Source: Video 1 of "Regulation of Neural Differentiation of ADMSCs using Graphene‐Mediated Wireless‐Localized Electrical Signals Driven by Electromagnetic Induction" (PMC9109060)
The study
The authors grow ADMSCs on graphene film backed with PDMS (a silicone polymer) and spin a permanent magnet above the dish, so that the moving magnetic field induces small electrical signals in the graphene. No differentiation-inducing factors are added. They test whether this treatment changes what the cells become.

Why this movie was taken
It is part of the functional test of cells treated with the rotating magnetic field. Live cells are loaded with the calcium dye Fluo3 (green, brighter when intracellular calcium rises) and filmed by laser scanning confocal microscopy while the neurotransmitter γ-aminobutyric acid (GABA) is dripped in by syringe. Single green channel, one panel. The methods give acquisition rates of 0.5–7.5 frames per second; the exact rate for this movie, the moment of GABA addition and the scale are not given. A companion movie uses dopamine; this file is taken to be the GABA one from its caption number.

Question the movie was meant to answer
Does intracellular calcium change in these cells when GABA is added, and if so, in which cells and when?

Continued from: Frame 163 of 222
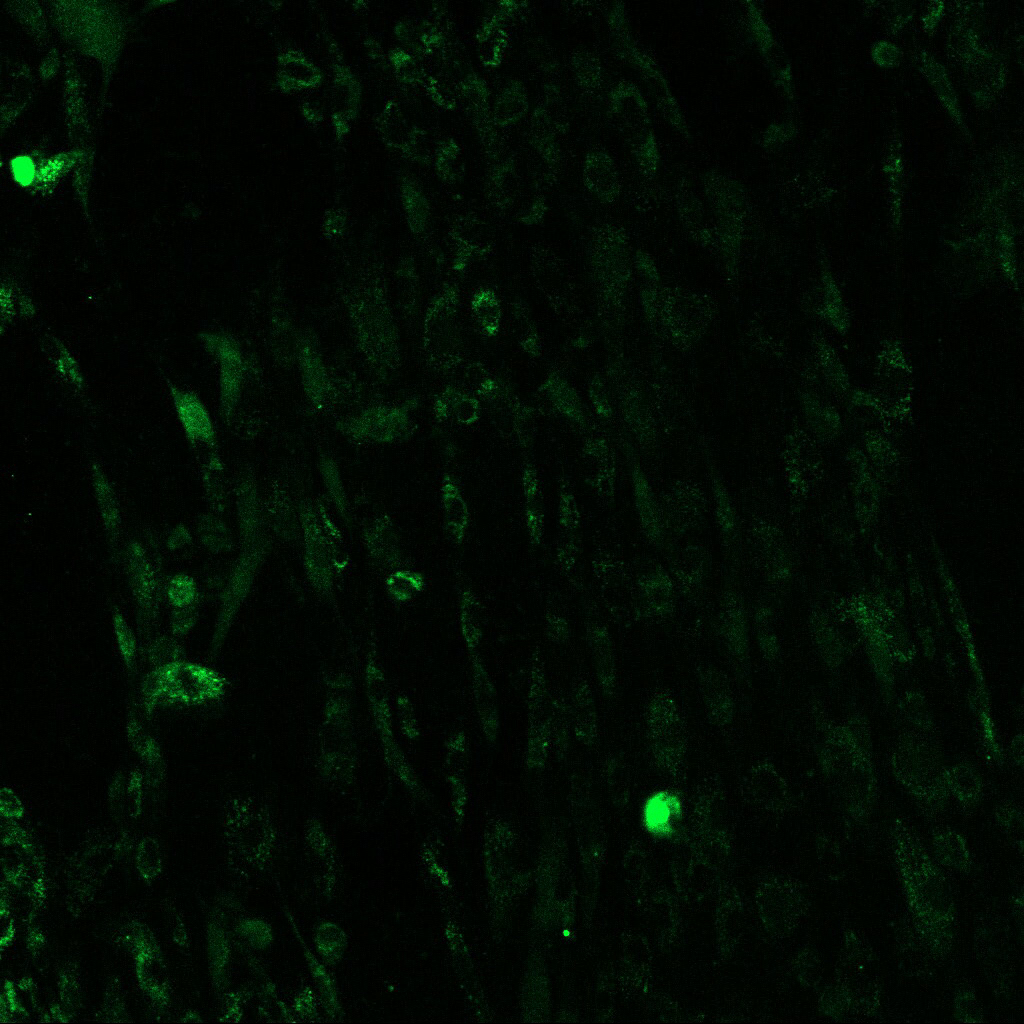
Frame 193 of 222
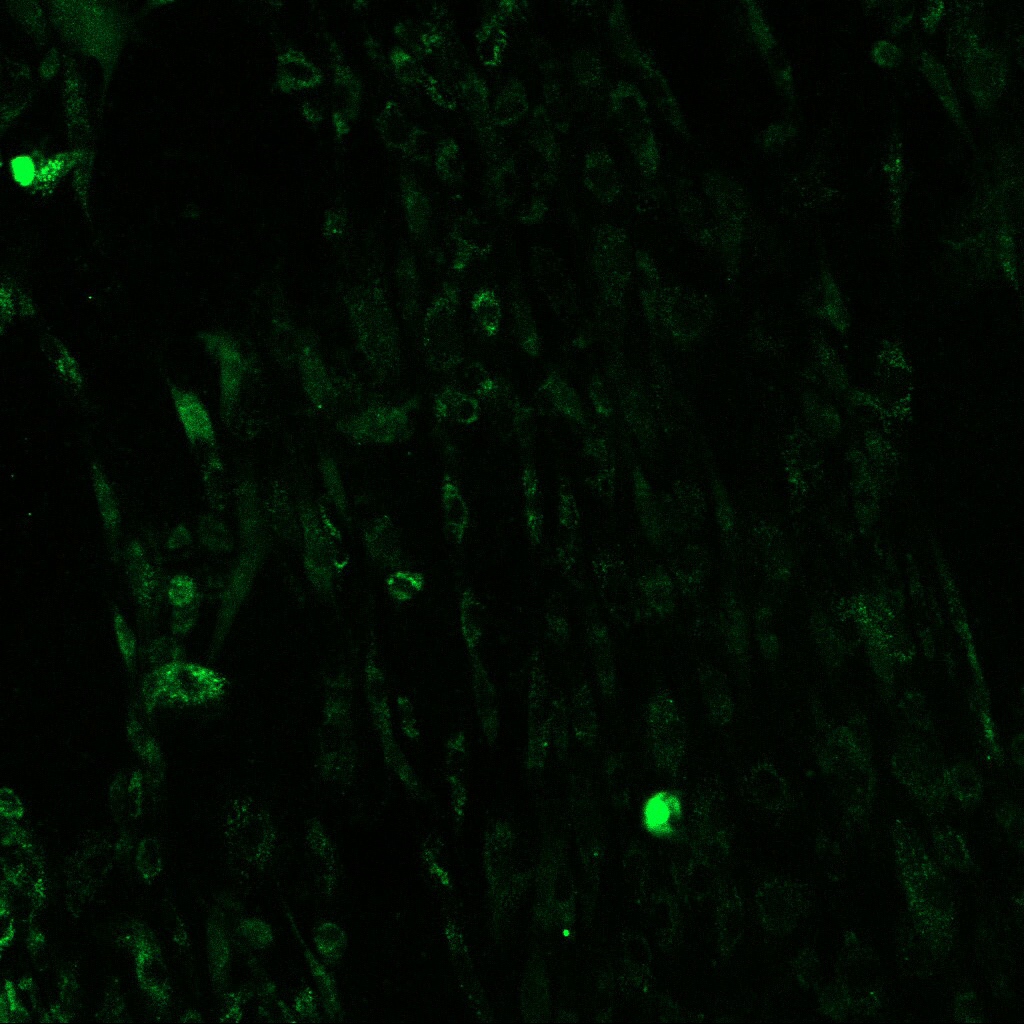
Two more cells begin to raise calcium while the rest of the layer slowly dims. The small spindle cell just below and right of the bright granular oval cell in the upper middle fills smoothly from about frame 175, gaining nearly three quarters by the end of the interval. A cell near the upper right corner rises similarly, by about two thirds. Outlines around both hold still, so calcium entry or store release fits better than a shifted optical slice. The left-margin spindle cell also begins to brighten, by about a quarter.

Diffusely filled cells lose signal for two reasons. Cells with no earlier rise, such as the bright-topped spindle cell at left, fall slowly together with the layer, as bleaching or dye loss would make them; in other cells, anion transporters export Fluo3 from the cytosol. Several earlier responders, including the spindle cell right of centre and the one near the bottom middle, fall two to four times faster as calcium is cleared. The elongated cell has returned to its starting brightness. The ringed and large granular cells keep their patterns, as organelle-trapped dye would. No wave or shared rise appears.

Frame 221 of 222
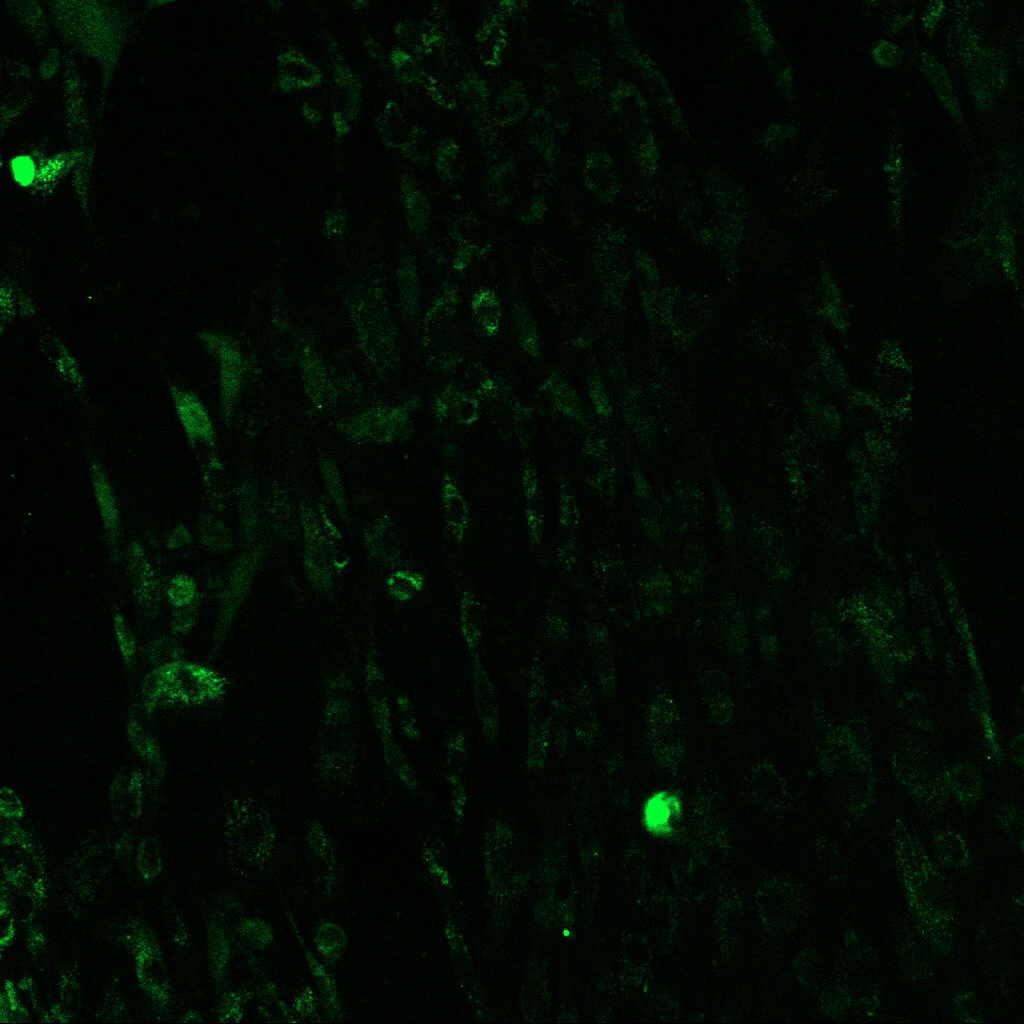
New single-cell calcium rises continue to the end of the movie. The clearest is in the spindle cell at the left margin, above the small round granular cell: its dim, grainy body becomes brighter, smoother and longer, gaining about three quarters, and it is still climbing in the last image. A thin cell in the upper middle also fills, by more than half, and a cell low on the right side begins to rise. The small spindle cell by the granular oval cell reaches its peak and levels off. The ringed cell, the large granular cell and the long faint cell at left hold steady, so these rises belong to individual cells and not to a moved optical slice.

Across the movie, about 30 scattered cells rise by roughly 1.4 to 4 times over one to several images and, where followed long enough, decline slowly. No cell clearly fires twice. The first strong rise comes just as the layer is jolted, and about ten start by frame 43, so arrival of the liquid is a reasonable trigger. GABA itself is not shown to be the cause; that would need a marked addition, a longer baseline and a vehicle control.

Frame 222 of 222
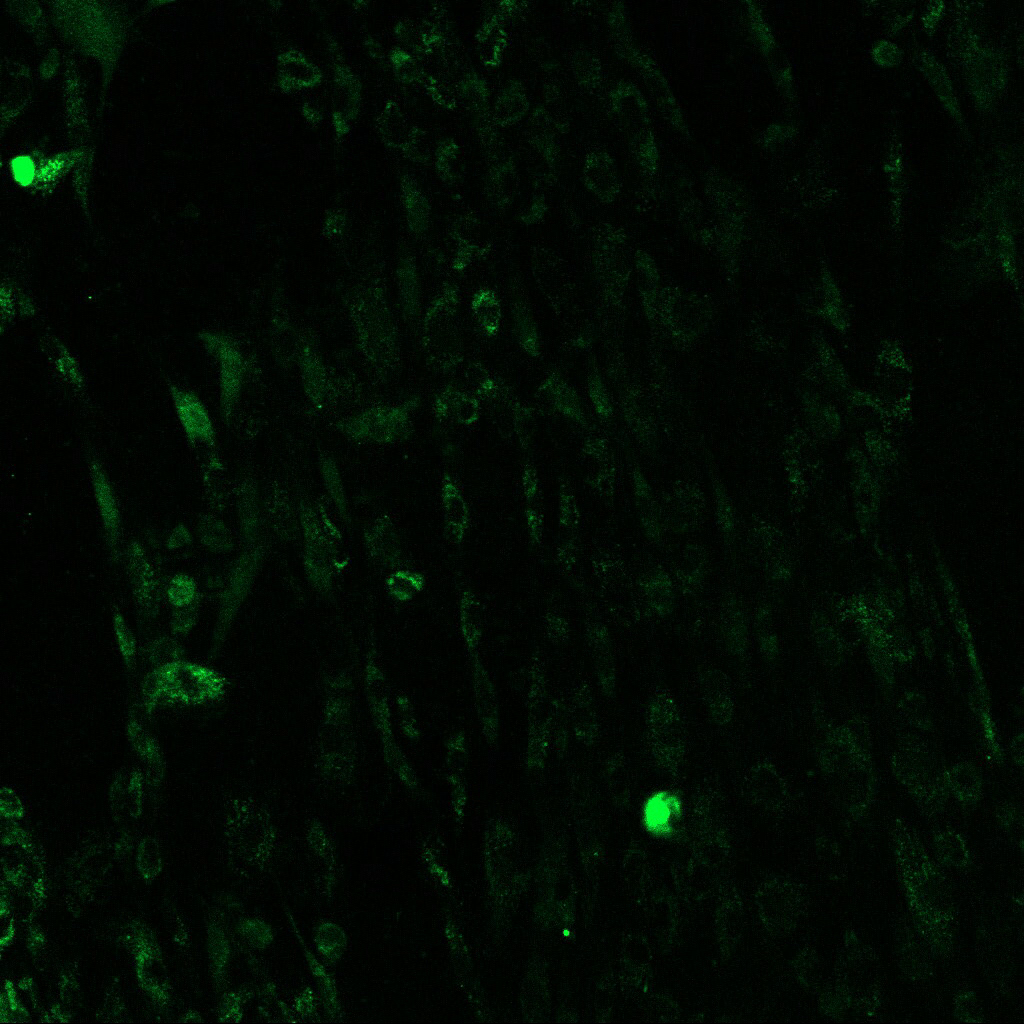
This frame repeats the image already shown in frame 221, because the file holds each recorded image for six frames. The unchanged cells therefore say nothing about calcium stability or focus over time. The left-margin spindle cell was still brightening in the last new image, so the movie ends before its peak or recovery could be seen.

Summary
Adipose-derived stromal cells keep cytosolic calcium low with pumps and can raise it within seconds through membrane channels or store release. GABA could do this if it depolarizes cells that hold high chloride, as in immature neurons. The 222 frames contain 37 recorded images, each shown six times. If each is one scan, the movie spans roughly 5–74 seconds at the stated rates.

The first two images (frames 1–12) are quiet. From frame 13 the layer is jolted, and a loosely attached spindle cell at the upper right curls, swings and settles leaning the other way by frame 37, as if moved by flowing liquid. At frame 19 the elongated cell beside the bright-topped one brightens about 2.5-fold, and about ten cells have begun rising by frame 43. Afterwards the layer is still, but further cells rise one after another: right of centre near frames 61–73, three right-edge neighbours at 109–121, and the left-margin cell still climbing at the end. A typical response rises over one to several images and decays slowly, while the whole layer dims by bleaching or dye loss. No wave or synchronous rise appears.

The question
Yes, intracellular calcium changes, in about 30 scattered cells, each at its own time. Smooth filling, a fast rise, a slow fall and neighbours that do not follow make focus change a poor explanation for the rises after frame 43; during the jolt, weak rises are less certain. The elongated cell is back at its starting brightness by about frame 175. Most cells show no clear rise.

The rises begin with the disturbance, which is probably the liquid arriving, but whether GABA caused them cannot be decided. The addition is unmarked, only two images precede the jolt, and there is no vehicle control. In the companion dopamine movie, which shows no such jolt, one cell shows a clear rise and fall while the rest mainly dim; it is a different field and not a control. Shear, released ATP and spontaneous activity remain possible. Even a true GABA response would not establish neuronal identity: primary adipose stromal cells raise calcium to GABA and to dopamine without neural induction (PMC10889231).

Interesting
1. Responders fire at scattered times, each apparently once, and a few neighbours rise close together. This could be a threshold response to slowly arriving GABA, or spontaneous activity; undifferentiated adipose stromal cells oscillate asynchronously, with mean intervals near 80 seconds (PMC4999807), so one event per cell would be expected in a short movie. Confidence in the transients is high, in their cause low. Test with a long baseline, vehicle drip, GABA-receptor blockers, calcium-free medium, and gap-junction or purinergic blockers.

2. Some cells carry smooth Fluo3 signal while others show perinuclear grains. This could reflect different esterase activity, dye export or organelle trapping, or different cell states. The contrast is clear; its cause is uncertain. Test with organelle markers, an anion-transport inhibitor, a genetically encoded cytosolic calcium sensor, and staining for neuronal and stromal markers afterwards.

3. A few rounded cells stay very bright without visible pulsing. They may be dying cells with lost calcium control, or heavily loaded cells; their centres are at the top of the recorded range, which would hide a further rise. Test at lower gain with a viability dye and annexin V, then calibrate with ionophore and a calcium chelator.

